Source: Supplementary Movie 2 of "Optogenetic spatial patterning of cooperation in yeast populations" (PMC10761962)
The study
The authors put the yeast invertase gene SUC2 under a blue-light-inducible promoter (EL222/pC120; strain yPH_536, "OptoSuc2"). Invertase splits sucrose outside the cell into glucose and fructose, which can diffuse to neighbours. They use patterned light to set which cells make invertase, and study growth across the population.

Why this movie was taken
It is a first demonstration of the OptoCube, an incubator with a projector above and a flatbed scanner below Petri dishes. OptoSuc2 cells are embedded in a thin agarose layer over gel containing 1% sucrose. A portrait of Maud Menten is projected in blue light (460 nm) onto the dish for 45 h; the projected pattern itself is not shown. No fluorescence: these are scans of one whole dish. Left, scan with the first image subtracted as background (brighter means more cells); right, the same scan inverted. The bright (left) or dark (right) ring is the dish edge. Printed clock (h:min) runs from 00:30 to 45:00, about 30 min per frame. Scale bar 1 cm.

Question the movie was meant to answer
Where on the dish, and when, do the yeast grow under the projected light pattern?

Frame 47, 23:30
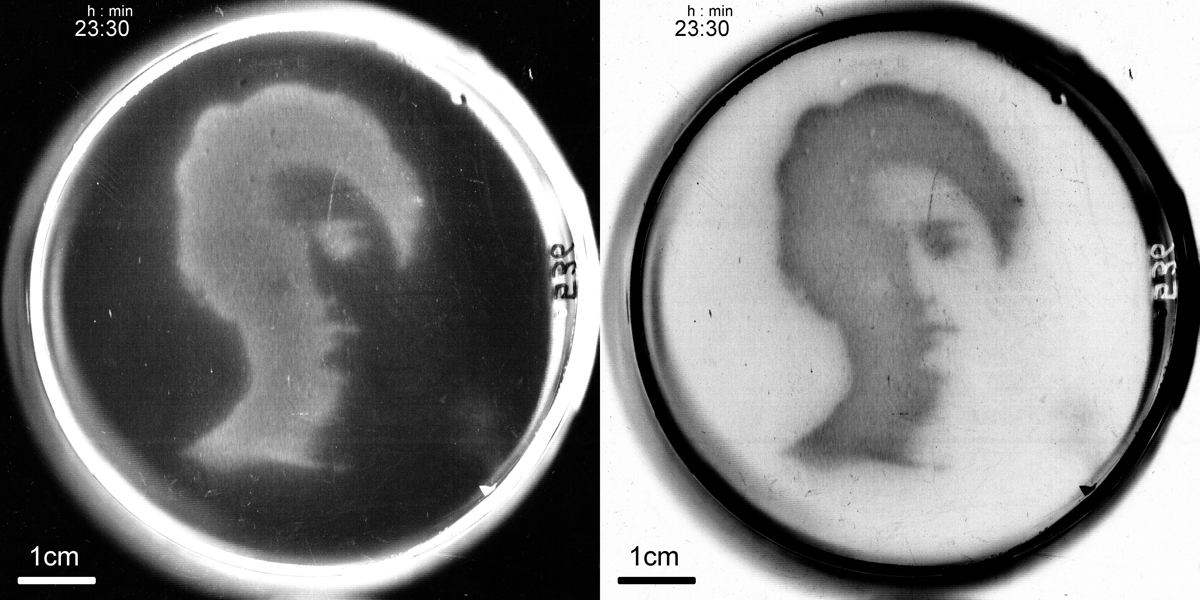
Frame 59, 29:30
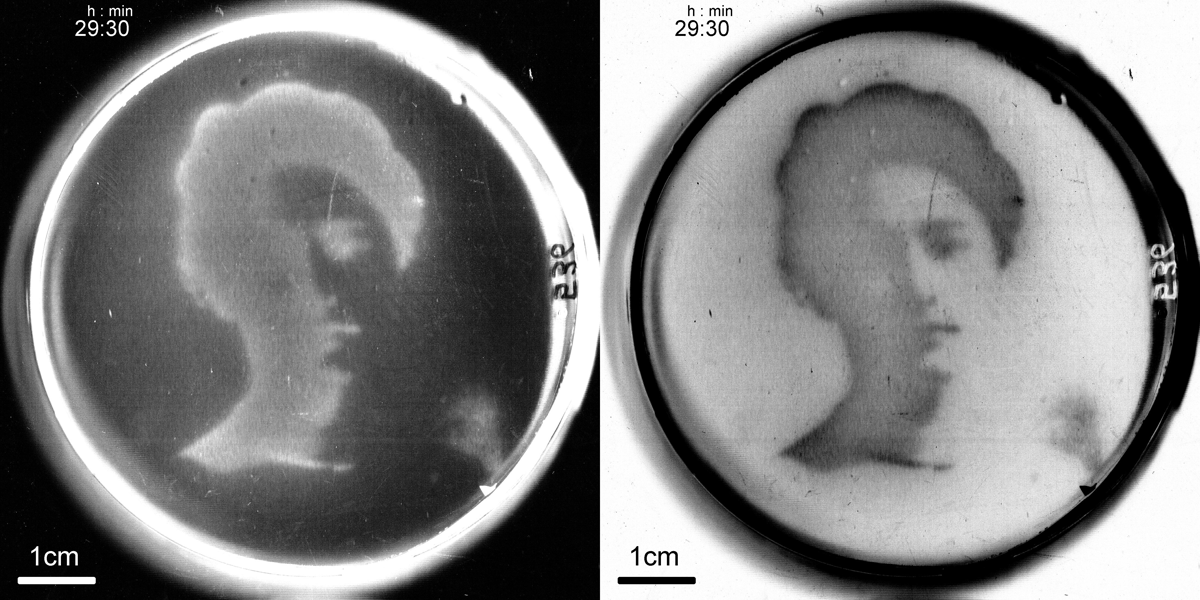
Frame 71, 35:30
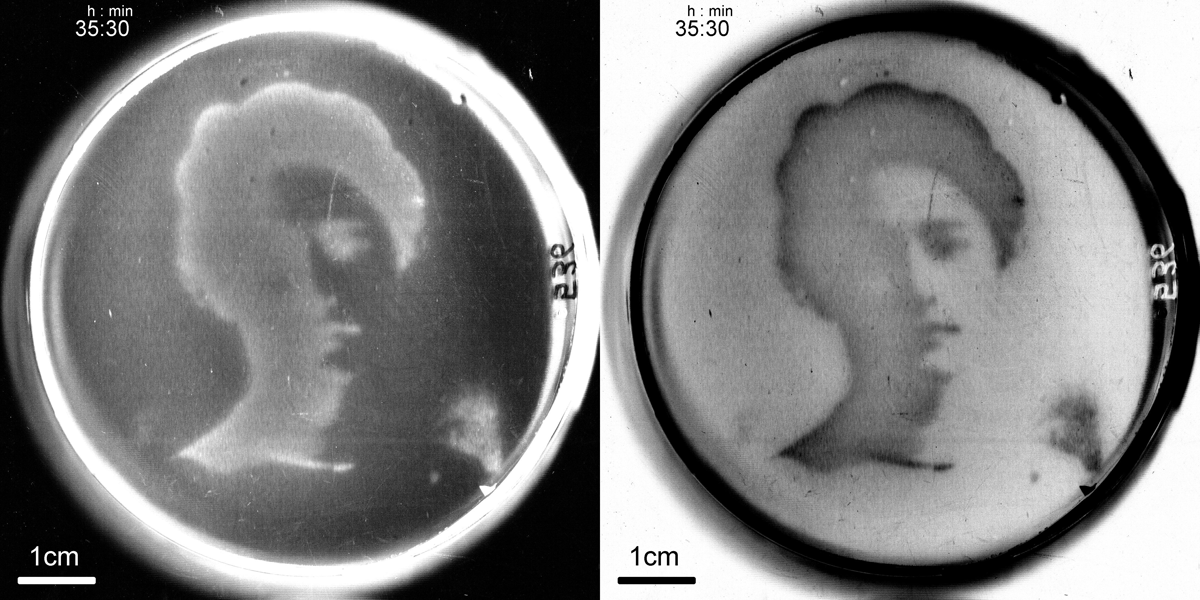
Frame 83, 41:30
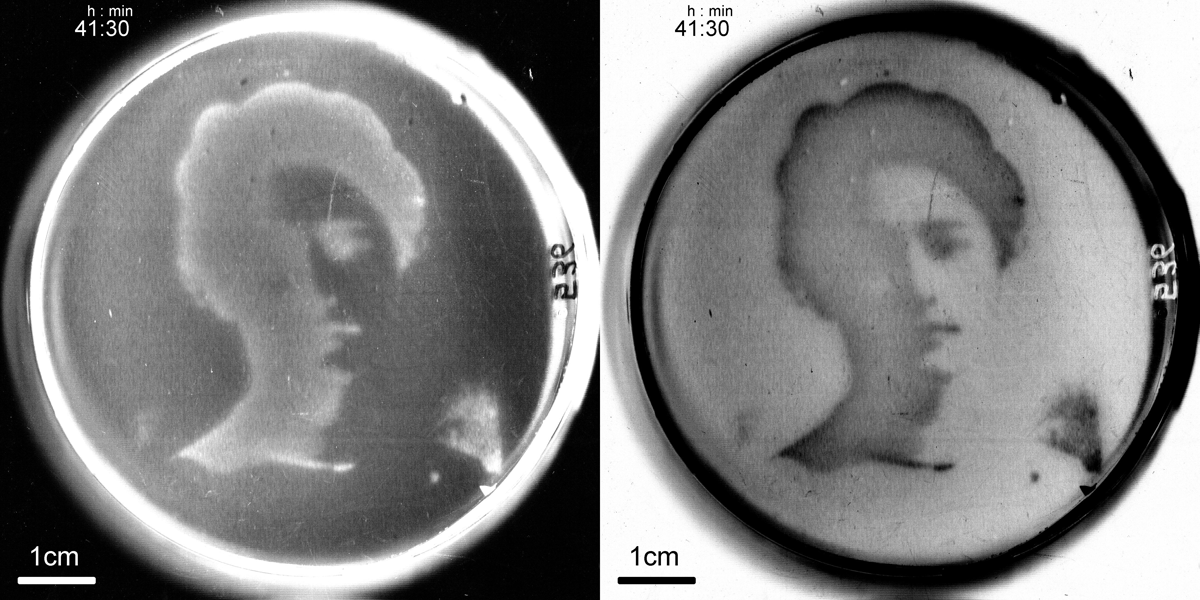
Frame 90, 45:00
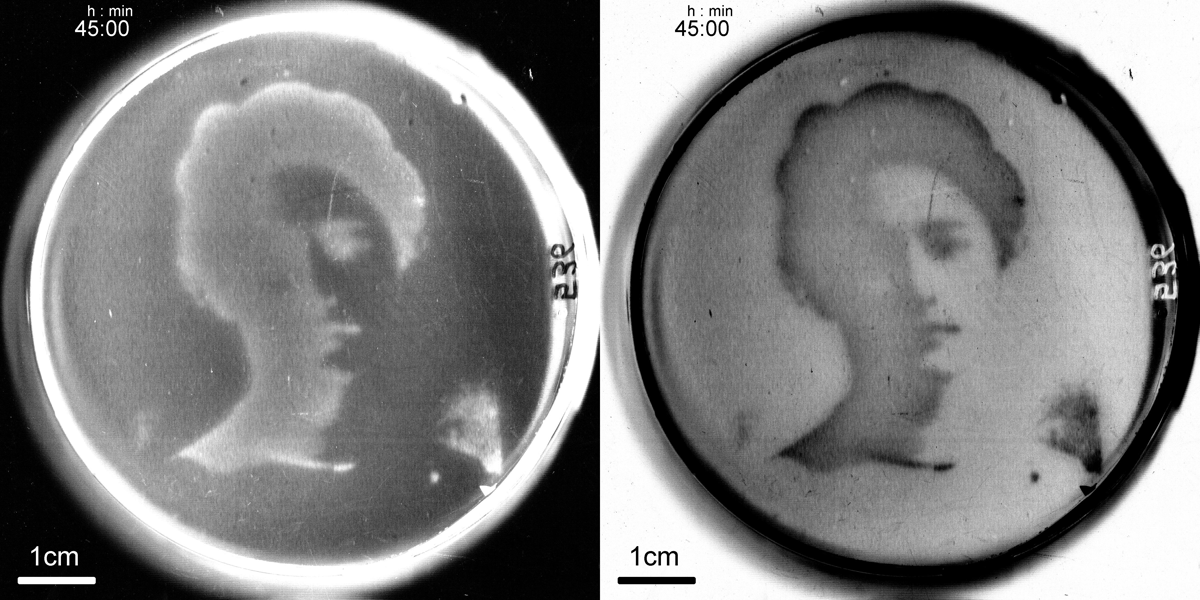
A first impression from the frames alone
The dense rim appears to depend on border shape: strong on convex lobes and tips, weak or absent on concave edges. Frames: from about 19:30 the brightest rim lies on the rounded bumps at the crown and back of the hair, on the neckline and on pointed ends. The concave neck edge at the nape and the inner hair edge around the forehead show little or no rim. The notes describe a rim but not this dependence on curvature. Knowledge: diffusion toward a consuming body delivers more to convex points than to concave recesses. Inference: local yield may record how much unused gel each border cell can draw on, so border geometry could set yield even under equal light. Tonal detail in the projected portrait could mimic this.

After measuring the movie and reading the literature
Bulging borders of lit yeast grow densest
In one dish of sugar-splitting yeast grown under a light portrait, border cells on most outward bulges and tips ended up denser than those in inward curves, probably because bulges can draw unused sugar from more of the surrounding gel.

What is missing comes first. This is one dish. The projected light could be viewed but not measured, no movie shows uniformly lit curved shapes away from the dish wall, and the simulated portrait did not match the movie significantly. The cause is therefore inferred.

The pattern itself is there. Lit yeast split sucrose and grow first; from about 20 h a dense rim forms at the border. All 5 convex segments measured finish at 175 grey levels or more (crown 201, forelock tip 180, back hair 176), and all 3 others at 145 or less (nape, forehead edge, face). Rim and curvature correlate at 0.4-0.6 along the contour and 0.79 on the left border alone. Lobes and notches of the outer hair alternate in step (0.70, lost when shifted). Convex lips and eye do not stand out in absolute density, and the nape keeps a modest rim, so 'absent on concave edges' is too strong.

Timing helps to separate causes. At frame 35 four main segments are equally dense, then they diverge, and the correlation goes from slightly negative to +0.6. Brighter light at lobes should have acted earlier. The published light pattern shows evenly bright back hair without a bright outline, by eye. It also shows a dimly lit forehead, whose missing rim is no fair test. Tip and neckline started lower, and dimmer light can raise final density in this strain, so tone may help there.

The paper explains the rim on straight bars: dark gel is a sucrose reservoir and border cells use it first. With its parameters in two dimensions and uniform light, a disc has a denser rim than a straight bar of equal width, and an enclosed concave edge has very little. The paper's uncommented checkerboard photograph looks alike. In Movie 3, 11 of 12 bar corners beat the straight sides, but so do all 6 end-middles at the wall, so this does not isolate corners.

Against the reading, the portrait model correlates only 0.54-0.59 with the movie (p 0.12-0.06) and underrates the crown, and outside density predicts the rim better than curvature (0.78). Gel, wall or tone probably contribute. Accessible dark gel, not compared here, may be the better variable.

This is a two-dimensional consequence of a published mechanism. The parts of the paper read and five searches do not describe it; share of space setting yield is known for separate colonies. Uniform discs, stars and notches far from the wall would settle it.

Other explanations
1. Projected tones: about 20% as main cause, likely a contributor at the shoulder, neckline and forelock tip. For: Fig. 4e is graded; dimmer uniform light, down to 12%, gives higher final density (Fig. 5d); tip and neckline started lower and curvature correlates with early density at -0.44. Against: back hair looks evenly lit in Fig. 4e with no bright outline (by eye) yet its rim follows lobes; nape and back hair match early (1.01); rim versus early density is 0.06, and rim versus curvature with early and outside-early density held constant is 0.66.
2. Dish, gel or wall effects: about 10% as main cause, about 30% as a contributor. For: background at the end is 143 left and 83 right; rim versus outside density 0.78, though dark-side growth is also expected to follow the rim; the crown near the wall is brighter than predicted. Against: cannot explain neighbouring lobes and notches, or the left border alone.
3. Contour-drawing artefact: under 3%; an early contour gives the same result.
4. Saturation, drift or repeated frames: under 3%; no saturated contour pixels; 18 of 18 sampled consecutive frame pairs differ. Drift was not measured separately.

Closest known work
Nearest: PMC10761962 (opened), same system, rim and sucrose-reservoir mechanism, on straight lines with a 1D model. Left as new: that the rim varies along one border with its shape, and when this appears. PMC8051089 (opened, passages): final E. coli colony size correlates with each colony's Voronoi area; same principle that share of space sets yield, but separate colonies and no border shape. PMC5902472 (opened, passages): diffusion-limited growth toward a nutrient source; nothing relevant found for curvature or convexity. PMC3153487 and PMC8386412 (seen in search only, not opened): invertase public goods in clumps; optogenetic control of public goods in yeast. That diffusion favours convex points of an absorbing body is established knowledge.

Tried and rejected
First portrait simulations used too small a dish (222 px) and starved the crown; there model and observed rim correlated only 0.24-0.29. Repeated with radius 245 px. An early-growth light proxy lost facial detail and did not clearly improve the fit (0.54-0.61, p 0.13-0.09). A low-threshold mask swallowed halo and forehead and was replaced. A check failed on syntax. A check returned nothing and was rerun coarser as a check, so the model's fine-lobe prediction was not obtained. Movie 3 corners were not counted as a clean test because of the wall.

